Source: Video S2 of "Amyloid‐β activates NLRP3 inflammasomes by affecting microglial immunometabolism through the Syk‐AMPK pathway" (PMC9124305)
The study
The authors culture primary microglia from the brains of newborn ICR mice, prime them with LPS (10 ng/ml, 3 h), add amyloid-β (Aβ42, 4 µM), and study inflammasome activation, cell signalling and mitochondria, with or without drugs such as the Syk inhibitor Bay 61-3606.

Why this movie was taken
It is one of three live recordings comparing mitochondria in vehicle-treated, LPS/Aβ42-treated and Bay-pretreated LPS/Aβ42 microglia. The caption does not name the condition; from the file order this is probably LPS then Aβ42 without inhibitor, but that is unsure. Green is MitoTracker (500 nM, loaded for 1 h before Aβ42), which labels mitochondria. Single panel; white asterisks mark three positions, not explained in the available text. According to the methods, one image was taken every 3 min for 5 h, from 2 to 7 h after Aβ42 was added. No clock is printed. Scale bar 10 µm.

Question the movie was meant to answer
Does the shape or arrangement of mitochondria in microglia change over these hours under this treatment, and if so, how?

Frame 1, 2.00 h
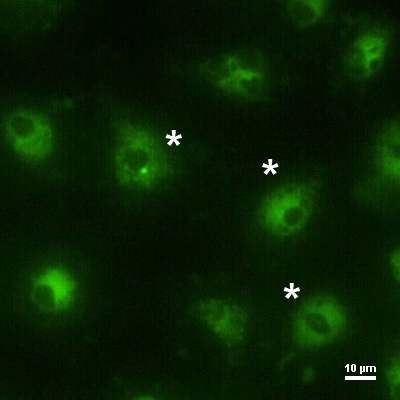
Each microglial cell, a resident macrophage of the brain, keeps its mitochondria as a dynamic population. Fusion joins them into tubules, Drp1-driven fission cuts them, and microtubule motors spread them or gather them around the nucleus. In macrophages generally, LPS primes NLRP3 and pro-IL-1β expression and shifts metabolism toward glycolysis. Aggregated Aβ then acts as a second signal, partly through Syk, and damaged mitochondria can feed inflammasome activation. The movie asks whether the mitochondria reorganise between 2 and 7 h after Aβ42, if this is indeed the uninhibited LPS/Aβ42 condition.

At 2 h the cells still hold MitoTracker-stained mitochondria packed around dark, unstained nuclei, with little signal reaching the periphery, in bodies roughly 15 µm across. The cells differ: two near the top contain thick, branching strands, suggesting joined or bundled mitochondria, whereas the cells beside the asterisks show a finer, hazier perinuclear mass. One of these has a single bright spot against its nucleus, perhaps a small mitochondrial cluster. Another cell, at lower left, masses its mitochondria on one side of the nucleus. Out-of-focus blur could hide individual tubules, so the haze is not evidence of fragmentation. Treatment began before filming, so this is a reference point, not an untreated baseline.

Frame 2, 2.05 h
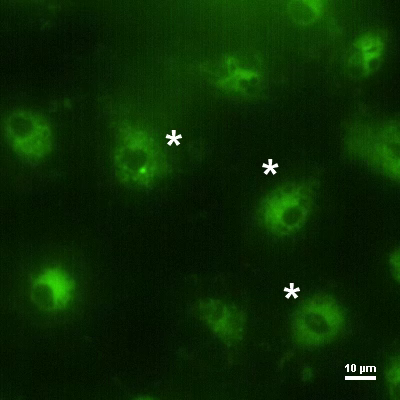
Over these three minutes the microglia hold their mitochondrial arrangement. Mitochondria can move or divide within minutes, but each population as a whole keeps its place: the perinuclear masses still surround the same nuclei, the two upper cells keep their thick branching strands, and the lower-left cell keeps its one-sided mass. Any remodelling driven by Aβ42 is therefore either slower than this interval or too fine to resolve here. The bright spot against one nucleus persists almost in place, so it is a real structure, probably a compact mitochondrial cluster, rather than noise.

The cell at the right edge is the exception, with diffuse signal now reaching further toward its neighbours. It may be extending a mitochondria-containing part of its cytoplasm, or another cell may be drifting past out of focus; one frame cannot separate these. The broad glow between the upper cells is out-of-focus light, not increased MitoTracker uptake.

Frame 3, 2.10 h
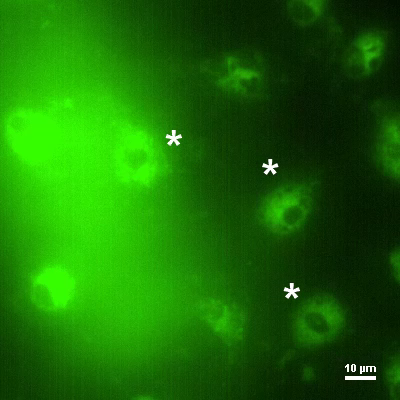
The microglia still hold their mitochondria in place. Where the view stays clear, the two upper cells keep their thick branching strands, and the two cells beside the right-hand asterisks keep their perinuclear rings, so no Aβ42-driven remodelling is resolvable six minutes into filming.

The surge over the left-hand cells is not a mitochondrial response. It spreads across cell-free space and has no cell outline, so it is out-of-focus light, probably from a MitoTracker-loaded floating cell or debris drifting above the layer. Beneath it, the three left-hand cells keep their positions and nuclei, and the lower-left cell keeps its one-sided mass. Their added brightness cannot be read as more mitochondria or higher membrane potential, and the compact spot beside one nucleus is masked rather than shown to have dispersed.

The right-edge cell's apparent extension has vanished, which favours the earlier alternative of out-of-focus material passing by over growth of a mitochondria-containing process.

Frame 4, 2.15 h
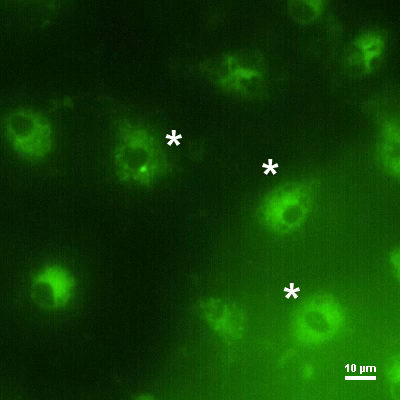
The microglia come through this interval with their mitochondria arranged as before. With the stray light gone from the left-hand cells, their networks reappear around the same nuclei: the lower-left cell keeps its one-sided mass, and its upper neighbour a hazy mass beside an off-centre nucleus. Losing or regaining mitochondrial potential would change MitoTracker signal within cell outlines, not in the empty space between them, so this fall in brightness is not depolarisation. The glow now lies over the lower-right cells, which fits drifting out-of-focus material, and their apparent brightening should be discounted too.

The compact spot is still against its nucleus after nine minutes, so it was masked, not dispersed. It is probably a stable cluster of mitochondria, though dye held in a lysosome or autophagic body is also possible. The right-edge cell has not put its extension out again: the space beside it brightens only as much as the cell-free background. A small diffuse lobe stays on its upper edge, so whether any process exists there remains open.

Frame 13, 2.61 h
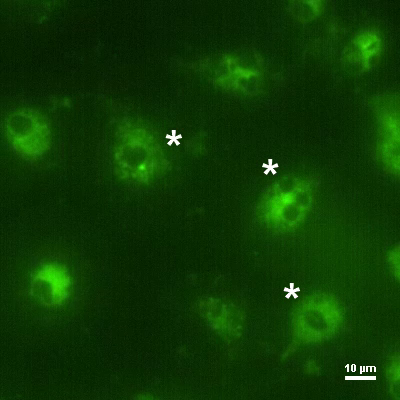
The microglia mostly keep their mitochondrial layout, but the cell beside the middle asterisk reorganises locally. Having looked stable through most of this half hour, within the last six minutes it shows rounded, MitoTracker-free spaces about 4–5 µm across beside its nucleus, with mitochondria packed into bright bridges between them. These are probably fluid-filled vacuoles, such as macropinosomes or swollen endosomes, pushing the mitochondria aside. Activated macrophages form them readily, and Aβ uptake is one possible cause, but neither membrane nor cargo is labelled. The brighter bridges therefore suggest crowding, not necessarily fusion or higher potential.

The cell beside the lowest asterisk now joins a faint streak, previously seen apart from its body, through a tapering process. Mitochondria or cytoplasm may have moved into an existing process, or the process may have come into focus. Its perinuclear ring outlasts the stray light, and the left-hand cell's compact spot persists. No general fragmentation is resolvable.

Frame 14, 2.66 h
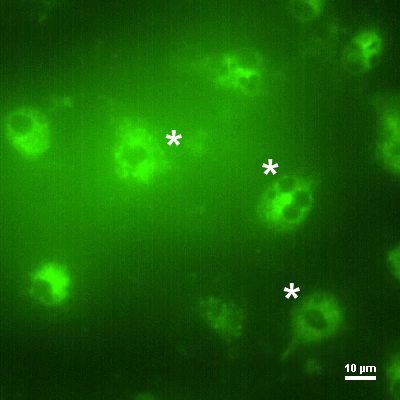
The cell beside the middle asterisk keeps its vacuole-like spaces for another three minutes, so they are not a one-frame focus effect. The rounded, MitoTracker-free spaces hold nearly the same positions with clear rims, and mitochondria remain packed in the bright mass and thin bridges between them. Stable vacuoles that have displaced mitochondria would explain this. The sharper edges alone do not establish swelling. The lowest of the three clear spaces sits where the single dark space stood at 2.00 h, so it is probably the nucleus, and the two beside it are the new ones; without a DNA marker this stays an inference.

The lowest-asterisk cell keeps its perinuclear ring and tapering process, which supports a real process but not recent growth. The left-hand cells' brightening extends into cell-free space, so it is again stray light rather than hyperpolarisation or dye uptake, and it lowers the contrast of the compact spot. The right-edge cell keeps its haze; the brighter surroundings only make it stand out less. No general fragmentation is resolvable.

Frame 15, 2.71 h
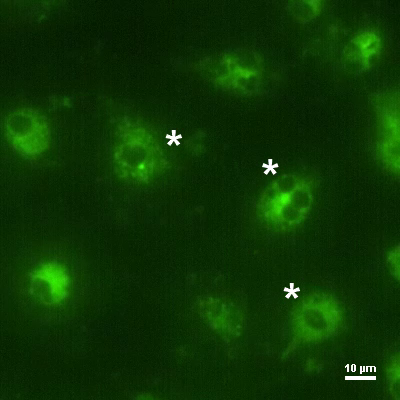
The middle-asterisk cell's vacuole-like spaces are still enlarging: the newer right-hand one widens from about 3.5 to 4.5 µm in these few minutes, with mitochondria crowded between it and its neighbours. Persistence plus growth favours swelling vacuoles beside the nucleus over a brief ruffle or focus change.

Elsewhere the microglia keep their mitochondrial layout, and the clearer view helps. In the cell beside the left asterisk, the compact spot is back against the nucleus, so after some 40 minutes it is still a long-lived body, whether clustered mitochondria or dye held in a lysosome. The grainy mitochondria around it were hidden by stray light rather than newly fragmented, and their dimming with the empty background is not depolarisation.

The right-edge cell's haze is much as it was six minutes ago; it looks stronger only because the surrounding glow has gone, so it does not report a mitochondrial change. The unmarked cell left of the lowest asterisk has dotted mitochondria in both frames, perhaps short fragments or tubules cut by the focal plane, but not a new change.

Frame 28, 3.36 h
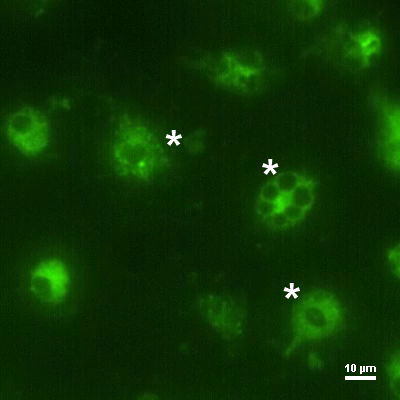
The cell beside the middle asterisk becomes much more vacuolated, and its mitochondria are squeezed into the remaining cytoplasm. The few MitoTracker-free spaces seen earlier, mainly on its right side, are joined by others in the left and lower cytoplasm. By about 3.16 h they form a rosette of about six, each roughly 3–5 µm across inside its rim, which then largely holds. Mitochondria now occupy a central hub with thin spokes and rims. One space stands where the original dark space was and has narrowed by about a third, so it may be the nucleus, compressed or shifted in depth; the others arose too quickly to be nuclei. Macropinosomes or endosomes that swell or fuse faster than they shrink would probably produce this, and Aβ uptake could contribute. The hub reflects displacement, not demonstrated fusion or fission.

The neighbours do not vacuolate: the lowest-asterisk cell keeps its ring and process, the lower-left cell its one-sided mass, and the left-asterisk cell its grainy mitochondria and compact spot, now some 80 minutes old. In the upper-right cell the branching strands remain but begin to concentrate toward one brighter point. Vacuolation is thus a single-cell response here, not a general mitochondrial rearrangement.

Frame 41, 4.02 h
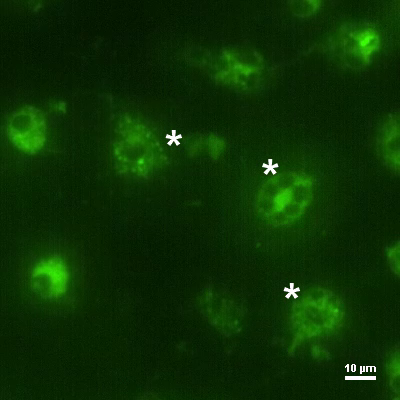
The middle-asterisk cell sustains its vacuolation while the mitochondrial partitions between vacuoles thin. Its rosette holds, but the left-hand spokes fade, leaving a compact hub, a thin outer rim and less divided spaces. Vacuoles may be fusing, or mitochondria withdrawing from the spokes; stray light exaggerates the loss in the last frame.

The small, faint MitoTracker-bearing body between the left and middle asterisks changes abruptly. It more than doubles in brightness in place at 3.97 h, and three minutes later a bright lobe sits about 6 µm to one side while the original spot has its old brightness back. A second stained cell or fragment settling over it and then beside it would explain this; fast extension of one cell, with mitochondria carried along, is the alternative.

The upper-right cell's strands gather further into one bright, compact region. From about 3.8 h the lowest-asterisk cell's smooth ring turns patchy, which could be early fission or a slight focus shift, and a separate stained body moves from about 14 to 11 µm from its centre. The left-asterisk cell keeps about the same number of dots; its compact spot is only fading toward them.

The right-edge cell's haze vanishes within one frame, by 3.52 h, exposing a dimmer ring around a dark centre. Out-of-focus material therefore probably caused its apparent extension; this is not depolarisation.

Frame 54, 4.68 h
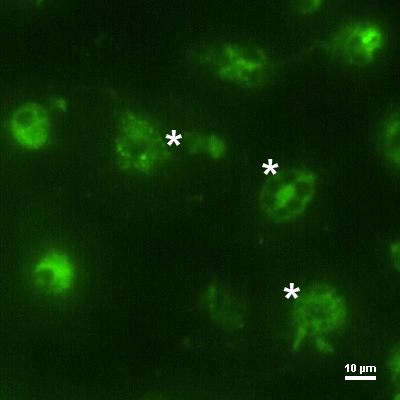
Most microglia settle into a plateau over these 40 minutes, and the middle-asterisk cell sustains its vacuolation without obvious collapse or further spread. Its mitochondria keep the compact hub, outer rim and right-hand partitions. The left-hand partitions stay faint after the stray light clears, so that light did not cause all of their apparent loss; vacuoles merging or mitochondria withdrawing remain possible. A rosette this durable suggests that vacuole formation and shrinkage are now roughly balanced.

The upper-right cell is the exception: its mitochondria still concentrate, the gaps between strands closing around one intense core, while the upper-middle cell holds its branches. The body with the new lobe keeps both lobes, and the separate body near the lowest-asterisk cell halts about 10 µm from that cell's centre.

Early fission now looks less convincing. The unmarked cell left of the lowest asterisk loses most of its dots to haze and a short streak, the lowest-asterisk cell becomes more finely netlike, and the left-asterisk cell's dots do not multiply. Softening in separate cells fits focus drift better than coordinated fusion, though neither is proven. All cells shift together, indicating stage drift rather than migration. No population-wide fragmentation is resolvable.

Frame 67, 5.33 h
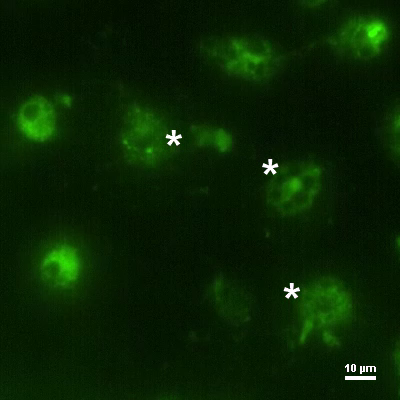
The microglia largely extend their plateau, and the middle-asterisk cell keeps its vacuolation for another 40 minutes. From about 5.1 h its mitochondrial hub becomes smaller and dimmer, while the rim and partitions remain and some left-hand ones look clearer in the last frame. Those spaces therefore have not all merged, which weakens fusion as the explanation for the earlier fading. Mitochondria may be spreading from hub to spokes, but a slight focus change could produce the same picture.

In the left-asterisk cell, fine dots fade into haze while the compact spot and a few bright neighbours persist. This fits defocus or dye loss better than coordinated fusion, and gives no sign of progressive fission. The upper-right cell keeps its mitochondria gathered in one bright core, whose remaining gaps are filling. A faint strand, already visible at 4.68 h, still links it to the upper-middle cell, probably a thin cell process; mitochondrial exchange is not shown. The lowest-asterisk cell keeps its tapering process, with the separate stained body resting beside it, and the late joint shift of all cells is stage drift, not migration.

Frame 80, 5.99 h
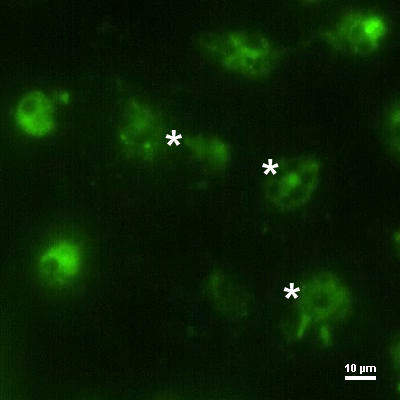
The microglia keep their overall mitochondrial layout, but the two-lobed MitoTracker-bearing body between the left and middle asterisks moves independently. From about 5.5 h it moves roughly 5 µm away from the upper cells and broadens, while its neighbours share a small opposite stage shift. It is probably one or two crawling cells, or a reshaping cell part; its mitochondria are carried along, and its hazier outline does not show fragmentation.

The upper-right cell completes a slower change: its once-branching mitochondria now form a filled, nearly round mass about 7 µm across. Motor-driven clustering toward one site or rounding of that part of the cell could do this; fusion is not shown.

The lowest-asterisk cell regains a clearer perinuclear ring around a dark centre from about 5.6 h. The separate stained body beside it narrows into a rod and turns to point toward the cell, while the cell's own left-hand process persists; the clearer ring could reflect focus.

The middle-asterisk cell remains vacuolated, with its hub and rim intact. Its partitions fade again without a matching loss of the hub, so mitochondria spreading outward from it gains no support. The left-asterisk cell keeps its bright spot and a few dots, giving no sign of progressive fission.

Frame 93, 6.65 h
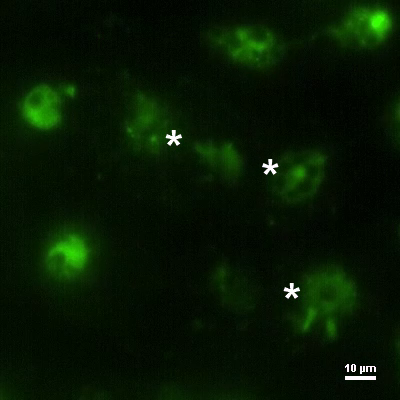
The microglia end this stretch in the same plateau, while the small MitoTracker-bearing body between the left and middle asterisks keeps moving on its own. As its neighbours share a small stage shift, it drifts the opposite way by about 3 µm, bringing it roughly 8 µm from where it rested at 5.33 h and a little nearer the vacuolated cell. Its two lobes, present since about 4 h, separate more clearly by a notch from about 6.3 h. Crawling driven by the actin cytoskeleton, with the mitochondria carried along, probably explains the movement; the lobes could be two cells or two parts of one, and do not show mitochondrial fission.

The middle-asterisk cell stays vacuolated, its hub and rim persisting for over three hours since the rosette formed. The upper-right cell keeps its round mitochondrial mass. The lowest-asterisk cell's process and the rod-shaped body beside it now hold their positions, and its ring softens, consistent with focus. The left-asterisk cell keeps its bright spot and dots. Slight dimming accompanies a darker background and does not establish depolarisation. No population-wide fragmentation is resolvable.

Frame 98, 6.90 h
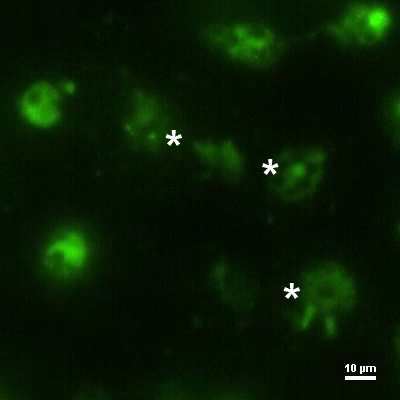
The microglia hold their mitochondrial plateau through this last quarter hour. The middle-asterisk cell stays vacuolated around its mitochondrial hub, the upper-right cell keeps its round mass, and the left-asterisk cell keeps its bright spot and dots. The two-lobed body between the asterisks slows: any further movement is about half a micrometre, near the measurement limit. The lowest-asterisk cell keeps its ring and the two rods beside it. The left rod joins the cell body and is probably a process rich in mitochondria; the right one arrived as a separate body, and whether it is now attached cannot be told without a membrane label. The brightening there at 6.70 h fills cell-free space and is gone three minutes later, so it is stray light.

Across the five hours, two cells rearranged clearly: one cell's mitochondria were displaced, probably by vacuoles, and the upper-right cell's strands gathered into one mass. No population-wide fragmentation is resolvable. Subtler fission, or changes completed before 2 h, remain possible, and without a confirmed condition this cannot be credited to Aβ42.

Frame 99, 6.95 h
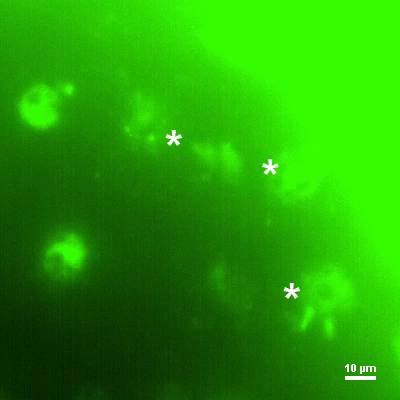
The microglia that remain visible keep their mitochondrial layout for another three minutes. The lower-left cell keeps its one-sided mass, the left-asterisk cell its bright spot and dots, the small body its two lobes, and the lowest-asterisk cell its ring, with the two rods beside it.

The flood of signal from the upper right is not a MitoTracker response. It saturates cell-free space over more than 60 µm, far wider than any cell here, and fades smoothly with distance. A strongly stained floating cell or debris, far out of focus, is the likeliest source. A detached dying microglia is possible, but no cell is seen detaching.

The two upper cells and the right-edge cell are hidden, so their state is unknown. The middle-asterisk cell still shows part of its lower rim around a dimmer space, consistent with continued vacuolation, but its merged hub and partitions are masked rather than shown to have fused or hyperpolarised.

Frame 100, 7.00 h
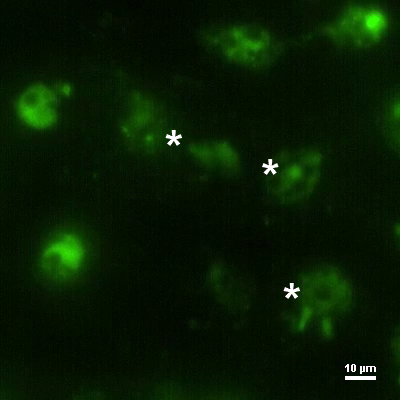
The microglia finish the recording with their mitochondria arranged as before the flood of stray light. The middle-asterisk cell again shows its compact hub, outer rim and right-hand partitions around MitoTracker-free spaces, so its apparent merging was masking, not fusion or hyperpolarisation. Vacuoles displacing mitochondria remains the likeliest explanation. A source that clears within three minutes fits floating stained material; the cells in view show no matching loss.

The upper-middle cell keeps its branching strands and faint link to its upper-right neighbour. That neighbour still holds the rounded, intensely stained mass, about 6–7 µm across, that it had before the flood, so the mass did not form behind the glow. It is the end of a gathering that ran for hours, either clustered mitochondria or a thick, rounded part of the cell. The small body's two lobes are now less distinct, consistent with reshaping or lost contrast rather than mitochondrial fusion.

The lowest-asterisk cell keeps its ring, with the two rods beside it. The movie thus ends with one strongly vacuolated cell, one cell with compacted mitochondria and no resolvable population-wide fragmentation; attributing this to Aβ42 still requires the control.

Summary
Microglia shape their mitochondrial populations through fusion, fission, motor transport and crowding by other organelles. Here, most cells kept MitoTracker-stained mitochondria around their nuclei throughout; the lower-left cell, for example, kept its one-sided mass from 2.00 to 7.00 h.

The middle-asterisk cell changed most. Two unstained spaces opened beside its probable nucleus between 2.56 and 2.61 h, enlarged, and with others formed a rosette of about six, 3–5 µm each, by about 3.16 h. These are probably vacuoles, which displaced mitochondria into a hub, rim and partitions that lasted to the end.

The upper-right cell also rearranged, gradually. Its branching strands (2.00–2.61 h) concentrated into a compact region by 4.02 h, then filled and rounded by 5.99 h into a mass about 7 µm across that stayed. Motor-driven clustering or cell rounding could cause it.

The lowest-asterisk cell turned patchy around 4 h, then hazier, without clear fragmentation. The faint body between the left and middle asterisks gained a bright lobe about 6 µm to its side at 4.02 h, then moved about 8 µm between about 5.4 and 6.8 h. Joint shifts of all cells were stage drift, and surges crossing cell-free space were stray light.

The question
The movie answers partly: mitochondria rearrange in some microglia, without a resolvable shift of the whole population. Comparing 2.00, 2.61 and 3.16 h shows displacement in the middle-asterisk cell; 2.00, 4.02 and 5.99 h show compaction in the upper-right cell. The left-asterisk cell's dots do not multiply and later fade, so fission is not established there. From 2.00 to 7.00 h the left- and middle-asterisk cells lose about 40% of their signal and the lowest-asterisk cell about 20%, while the upper-right, upper-left and lower-left cells brighten; uniform bleaching cannot explain this, but defocus, loss of potential or gathering of mitochondria might. The two companion movies, also without stated conditions, show no rosette forming. In Video S1, one cell's mitochondria also collapse into a compact mass, so compaction is not unique to this recording. Changes before 2 h are unseen, and the unconfirmed condition prevents attribution to Aβ42.

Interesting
1. The middle-asterisk cell's spaces could be macropinosomes or swollen endosomes. Neuronal cell lines take up oligomeric Aβ by macropinocytosis (PMC9524458), but macrophage macropinosomes normally shrink as Na⁺ and Cl⁻ leave (PMC9203271), so a rosette lasting almost four hours suggests failed shrinkage or another compartment. I am fairly confident of vacuolation, but not of its identity or cause. Fluid-phase dextran, labelled Aβ, and membrane and DNA dyes would test this; PIKfyve activity is worth checking, since losing it enlarges lysosomes and vacuolates cells (PMC11171791).

2. The upper two cells show a faint link by about 4.0 h, not evident at 2.00 h, as one cell's mitochondria compact. Microglia loaded with α-synuclein share cargo through tunnelling nanotubes and receive mitochondria from healthy neighbours (PMC8527836). Here it could equally be an ordinary process; confidence in exchange is low. Membrane and actin labels, plus photoactivated mitochondria, would test continuity and transfer.

3. A separate MitoTracker-bearing body moves from about 17 to 10 µm from the lowest-asterisk cell's centre between 2.00 and 4.4 h, stops there, and becomes the right-hand rod by 5.99 h. Because the cell itself moves only about 1 µm, the body does the travelling: a crawling fragment, a retracting process or a target being drawn in. I am confident of the approach, not the mechanism. Confocal membrane and lysosome imaging, with actin inhibition, would separate these.

